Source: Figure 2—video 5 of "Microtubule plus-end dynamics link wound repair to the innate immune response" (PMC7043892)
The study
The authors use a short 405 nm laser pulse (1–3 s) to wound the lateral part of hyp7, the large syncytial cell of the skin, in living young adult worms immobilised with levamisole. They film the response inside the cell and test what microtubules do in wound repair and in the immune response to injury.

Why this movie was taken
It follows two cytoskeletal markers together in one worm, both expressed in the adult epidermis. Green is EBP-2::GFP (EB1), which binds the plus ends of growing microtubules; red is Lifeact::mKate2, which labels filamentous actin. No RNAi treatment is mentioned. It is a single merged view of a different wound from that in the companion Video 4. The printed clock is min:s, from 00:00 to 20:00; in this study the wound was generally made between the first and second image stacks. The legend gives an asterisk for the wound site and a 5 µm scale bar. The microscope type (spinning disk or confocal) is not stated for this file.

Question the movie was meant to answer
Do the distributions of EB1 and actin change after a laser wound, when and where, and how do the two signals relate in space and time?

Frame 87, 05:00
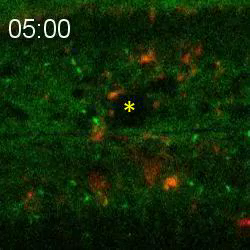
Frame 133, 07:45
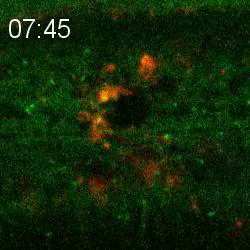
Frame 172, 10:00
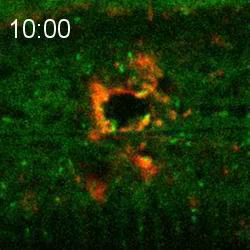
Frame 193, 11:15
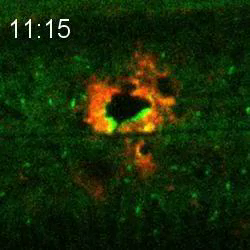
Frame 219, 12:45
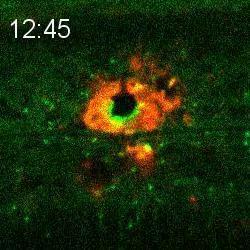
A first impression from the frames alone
A second gap opens late, waits over ten minutes, then is ringed and filled within minutes. Seen: cytoplasm that was even before about 04:30 becomes depleted of both markers and stays unringed. A strip carrying both markers appears at 16:15, nearly encircles the gap by 17:30, and the gap is almost filled by 18:45-20:00. The strip appears just as the main wound centre finishes filling (about 16:00). Inference: this may be secondary membrane damage whose repair is held back by a limited actin or regulator pool or by a spatial hierarchy, or an intact depleted zone that ruptures only near 16:00. A displaced organelle is also possible. The background does not predict a delayed second repair.

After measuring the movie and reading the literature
Distant second gap opens late, then closes
In one wounded worm, a dark gap opened in the skin cell about 14 µm from the laser wound, waited about 11 minutes, and was then ringed and filled by the same two cytoskeletal markers as the wound, but its cause was not tested and two other nearby gaps also waited 8 to 10 minutes or more for a ring.

First, what is missing: nothing here marks membrane, calcium or depth, so whether the second gap was ever a hole in the cell cannot be tested. It was seen in one worm, in 1 of 3 satellite gaps, and in 0 of 5 other movies opened.

The skin syncytium hyp7 repairs a laser hole by building actin, with growing microtubule ends at the inner edge. Here the same sequence happens twice. Across the lengthwise line from the wound, beside an older Lifeact patch, EB1 signal is even until about 4:30. It then falls to about 60% of its surround, and the dark area grows over about six images. Lifeact only returns to background, so the lasting loss is of EB1. The gap has no ring until about 16:15. A rim bright in both colours covers half of it then and all of it at 17:30, and the gap is filled by about 19:15-20:00. Three control spots never gain a rim. Drift and whole-field focus do not account for it; local depth might.

The delay is less special than it looks. Measured the same way, a gap just below the main wound is dark from 2:30 and half-ringed at 10:30, and one at upper right is dark from the start and half-ringed at 12:45. The main wound itself needs until 8:45 for nine of twelve sectors. Both other gaps were ringed, and the lower one refilled, while the main hole was open. Main-ring actin did not fall as the remote ring began. These results count against a limited pool or main-wound-first rule, without excluding distance effects.

The common core I keep is a dark pocket that forms or enlarges after wounding and later draws ordinary ring closure. Whether it ruptured near 16:00 or stayed an intact pocket squeezed shut is open, and I give these equal weight. Against rupture: the upper-right pocket was dark at once, was ringed and never closed; ARX-2 lobes touching a wound are ringed without closing; and a published moesin patch holds several holes. For rupture: the late soft-to-sharp edge and a filled star patch like that of the main wound. A further laser hit is unlikely but possible, as worms had one to three wounds.

The paper does not discuss the gap. Figure 2D crops it out, leaving part of its filled patch at 20:00. Actin-onset outliers near 8 and 18 min have no stated source. Papers opened describe the repair machinery, not a remote late gap. What is left as new is one remote, late event whose cause is untested.

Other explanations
1. Intact vacuole or pocket coated and collapsed, about 35% (half of the best explanation). For: many small dark inclusions at rest in video 4; C dark from 0:00-0:15; ARX-2 lobes ring satellite bodies; published stills show several holes in one moesin patch at 20 min. Against: those bodies do not close to a filled star patch.
2. Early breach with repair held back by a limited pool or by main-wound priority, about 10%. For: A's ring starts about 2 min after the main dark core is lost (13:45-14:15). Against: B half-ringed at 10:30 and refilled from 12:00, C half-ringed at 12:45, both while the main hole was open; main-box red was flat at 120-125 from 14:00 to 17:45; two wounds close side by side in video 4. A and B lie across the lengthwise line or near it at different distances (about 14 and 10 µm), so distance-dependent priority is not excluded. Free pools were not measured.
3. Unmarked extra laser hit, about 8%. For: 1-3 wounds per worm. Against: pulses come between the first two stacks; A opens gradually at 4:30-5:30.
4. Displaced nucleus or other organelle, about 7%. Against: the hole shrinks and is replaced by cytoskeleton.
5. Local focus or depth change, display or drift artefact, about 5%. Against: flat whole-field indices, small drift; a local depth change remains possible.

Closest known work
Nearest: PMC7043892 (source, opened). Same: EB1/actin ring closing inward at a laser wound in hyp7. Left as new: a second remote gap that opens after the pulse and closes late, in 1 worm.
PMC7855202 (opened, passages): actin-polymerisation closure in this epidermis; no delayed second gap in those passages.
PMC13762749 (opened, passages): tension loss and ESCRT-III at large wounds in the same cell; could give a reason for secondary damage, but no such event found in those passages.
PMC9497110 (opened, passages): review of cell-wound actin rings; searches for multiple, secondary or adjacent wounds found nothing relevant.
PMC6023832 (not opened, abstract only): F-actin-coated endocytic vacuoles that can rupture in acinar cells; resembles the vacuole reading, without a wound. The search covers open-access titles and abstracts only, so absence is weak evidence.

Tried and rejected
Whole-field focus loss; tissue drift; one-frame laser hit; actin transfer from the main ring (flat red); main-wound-first order (2 of 3 satellites half-ringed while it was open). The main-wound region in a check was misplaced and the asterisk contaminates early main-core values in a check and early main sector counts; those values are not used. The first B region (147,168) was off centre and is replaced by (144,151).

